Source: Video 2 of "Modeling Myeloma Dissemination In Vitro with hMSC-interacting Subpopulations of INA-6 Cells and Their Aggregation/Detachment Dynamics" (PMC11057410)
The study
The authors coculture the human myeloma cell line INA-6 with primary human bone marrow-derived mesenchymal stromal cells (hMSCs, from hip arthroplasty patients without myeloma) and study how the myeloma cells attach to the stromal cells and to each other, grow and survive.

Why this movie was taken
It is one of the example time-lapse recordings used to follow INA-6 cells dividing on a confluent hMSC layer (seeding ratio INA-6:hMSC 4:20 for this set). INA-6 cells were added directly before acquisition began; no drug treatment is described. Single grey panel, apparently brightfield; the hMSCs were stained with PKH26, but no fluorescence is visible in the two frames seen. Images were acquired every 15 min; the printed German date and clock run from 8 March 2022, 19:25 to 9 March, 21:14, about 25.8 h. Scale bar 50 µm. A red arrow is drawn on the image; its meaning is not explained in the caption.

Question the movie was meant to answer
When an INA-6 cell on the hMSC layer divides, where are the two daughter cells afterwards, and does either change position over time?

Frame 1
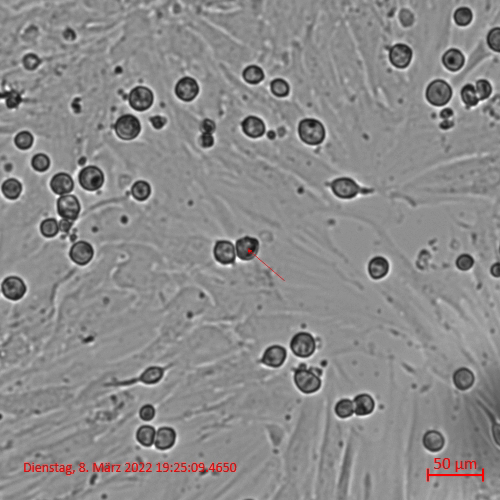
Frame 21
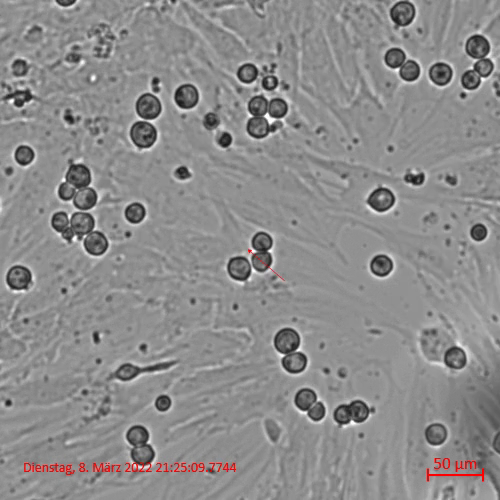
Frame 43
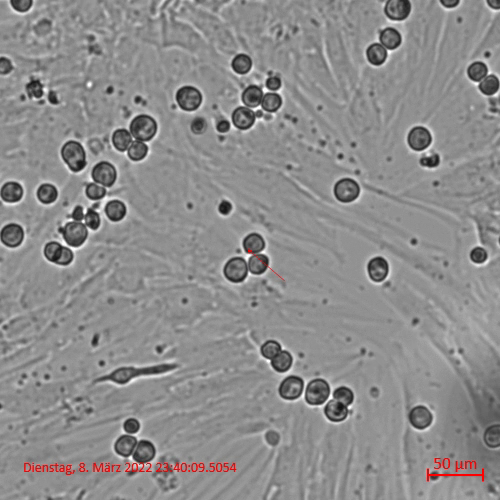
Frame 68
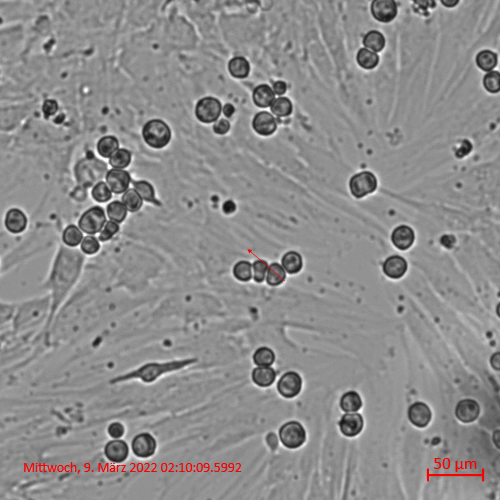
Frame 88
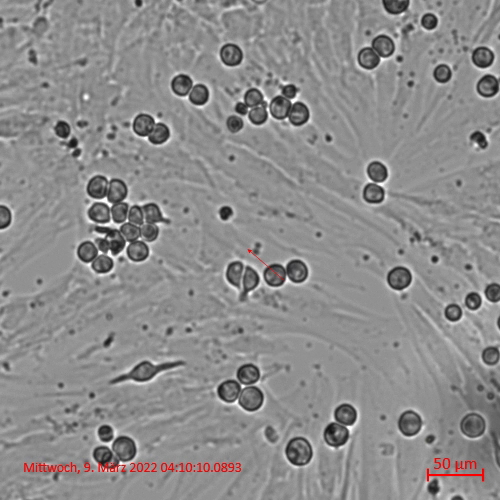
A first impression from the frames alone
Completed-looking INA-6 division reverses: two sisters become one cell and stay one. Frames: two unequal sisters are separate at 20:10-21:25. They share one outline around 21:55-22:10. A single smooth body of about their combined volume then persists for over 6 h, including after it leaves its neighbours. Other stacked pairs in this movie reopen within about 15-45 min, so simple stacking fits poorly. Established: late furrow regression gives binucleate cells. Inference: an unsevered midbody regressed roughly 2 h after apparent cytokinesis. This would be a route to tetraploidy in myeloma that a single snapshot would miss.

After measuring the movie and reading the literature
Two new myeloma sister cells merge back together
In one of about 27 divisions counted in this movie, a myeloma cell pinched into two unequal daughters that, about two hours later, became one large cell within a 15-minute step and stayed one for six and a half hours; an uncut bridge between them is the likely but untested cause.

What cannot be tested comes first: there is no membrane, DNA or midbody label and no z-stack, and the cell leaves the field before its next mitosis. A single membrane, two nuclei, 4N content and an uncut bridge are therefore inferred. The event was seen once, in about 27 divisions.

A myeloma cell divides near the lower centre at the start of the movie. A plate-like bar is visible at 19:25-19:40, and by 19:55 the cell has cleaved into a larger and a smaller half, each with its own bar. For 1.75 h an observer would call this a finished division: two outlines with a pale cleft between them, though never out of contact. Between 21:40 and 21:55 the cleft disappears. Successive exposures then show a dumbbell with one continuous outline, a bean with one notch, and an oval. The body rounds up, leaves its neighbours and stays single until the image edge, 6.5 h later.

Size agrees. Sisters of about 376 and 240 px become one body of mostly 541-579 px (518 once, when crowded), and the nearest comparable neighbour is smaller in each frame, so I exclude a swap. Relative to a sphere holding both sisters' volume, the merged area is 1.08-1.16 (1.04 when crowded); mothers elsewhere give a median of 1.10 against their own daughters.

Some measurements do not help. The minimum of the intensity profile along the sister axis is the same before and after, and the cleft is weak at two time points, so complete separation was never shown. Two nuclei are not clearly visible. Overlap remains the main rival, and Hodgkin work warns of sisters that only look fused. But stacked pairs here show crossing outlines and reopen. Engulfment should leave a cell-in-cell ring, and none is seen. An uncut bridge that widened is the most economical cause.

It is the only one of four persistent detector hits to survive inspection, and the pairs in Videos 3 and 4 stay two cells, 0 of 2. The division was also among the most unequal, but one case proves no link.

In the passages and figures I opened, the source paper does not report it; Figure 3 has only two outcomes. The phenomenon is known: 3.2% of small KMH2 Hodgkin cells re-merge through a thin bridge. What is left as new is one filmed example in a myeloma line, with no rate, ploidy or consequence. My searches found no earlier one in myeloma.

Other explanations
1. Stacking or tight apposition of two intact sisters (about 0.08). For: stacking is common here, and PMC4416800 reports 0.8% of cells whose sisters only looked fused and rounded up separately at the next mitosis; our cell is lost before that test. Against: stacked pairs show two crossing outlines (neighbour pair f18-f31, open again by f33; Video 4 f160-f200); this body shows one outline and became round.
2. True fusion of two fully separated sisters (about 0.05). For: outlines looked complete at f8-f23. Against: never out of contact; a sub-resolution bridge is invisible in brightfield. Not distinguishable here from regression by direct evidence.
3. Engulfment of the small sister (about 0.02). For: unequal sizes, notch at f28. Against: f26 is an open dumbbell and no cell-in-cell ring follows.
4. Identity swap, or loss of the small sister with growth of the large (below 0.01). Against: 377 to 574 px in one step, no debris, comparable neighbour always smaller.
5. Focus or playback artefact: adjacent cells stay sharp; repeats are only playback.

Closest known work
Nearest opened: PMC4416800 (passages). DIC time-lapse of Hodgkin lines: 3.2% of small KMH2 cells complete furrow ingression, stay joined by a thin bridge, then regress to a binucleate cell; 0.8% only look fused. Same kind of event in another B-lineage tumour, with the bridge resolved, which we cannot do. Left as new: one filmed example in a myeloma line on stroma.
PMC5432067 (passages): cites incomplete cytokinesis and re-fusion of tethered sisters as the origin of giant Hodgkin/Reed-Sternberg cells.
PMC3870723 (Rengstl 2013; NOT opened, known from citations): primary report; PMC4416800 quotes about 83% of RS cells arising from sisters failing late cytokinesis.
PMC6702736 (passages): detached fibroblasts stall before abscission; some become binucleate after re-adhesion.
PMC11090133 (passages): human hepatocyte organoids regress the furrow late; 5-8% of M phases.
PMC9175824, PMC9757013 (search openings only): multinucleated plasma cells in myeloma patients.
Four myeloma-directed searches found no filmed sister re-merging in myeloma; weak evidence of absence.

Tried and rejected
Searched the movie for other persistent merges: 3 of 4 hits rejected, being already-large cells beside dark or other cells. Tested identity swap by size, stacking by comparison with overlapping pairs, volume against 32 candidate divisions. The axis-profile minimum failed to separate one cell from two, so it is not used as evidence. A link to unequal cleavage or to the blebs on the mother is untestable with n = 1. The first reader's "stacked pairs reopen in 15-45 min" was seen for the adjacent pair but not counted across the field. The first reader's tetraploidy route is not tested.

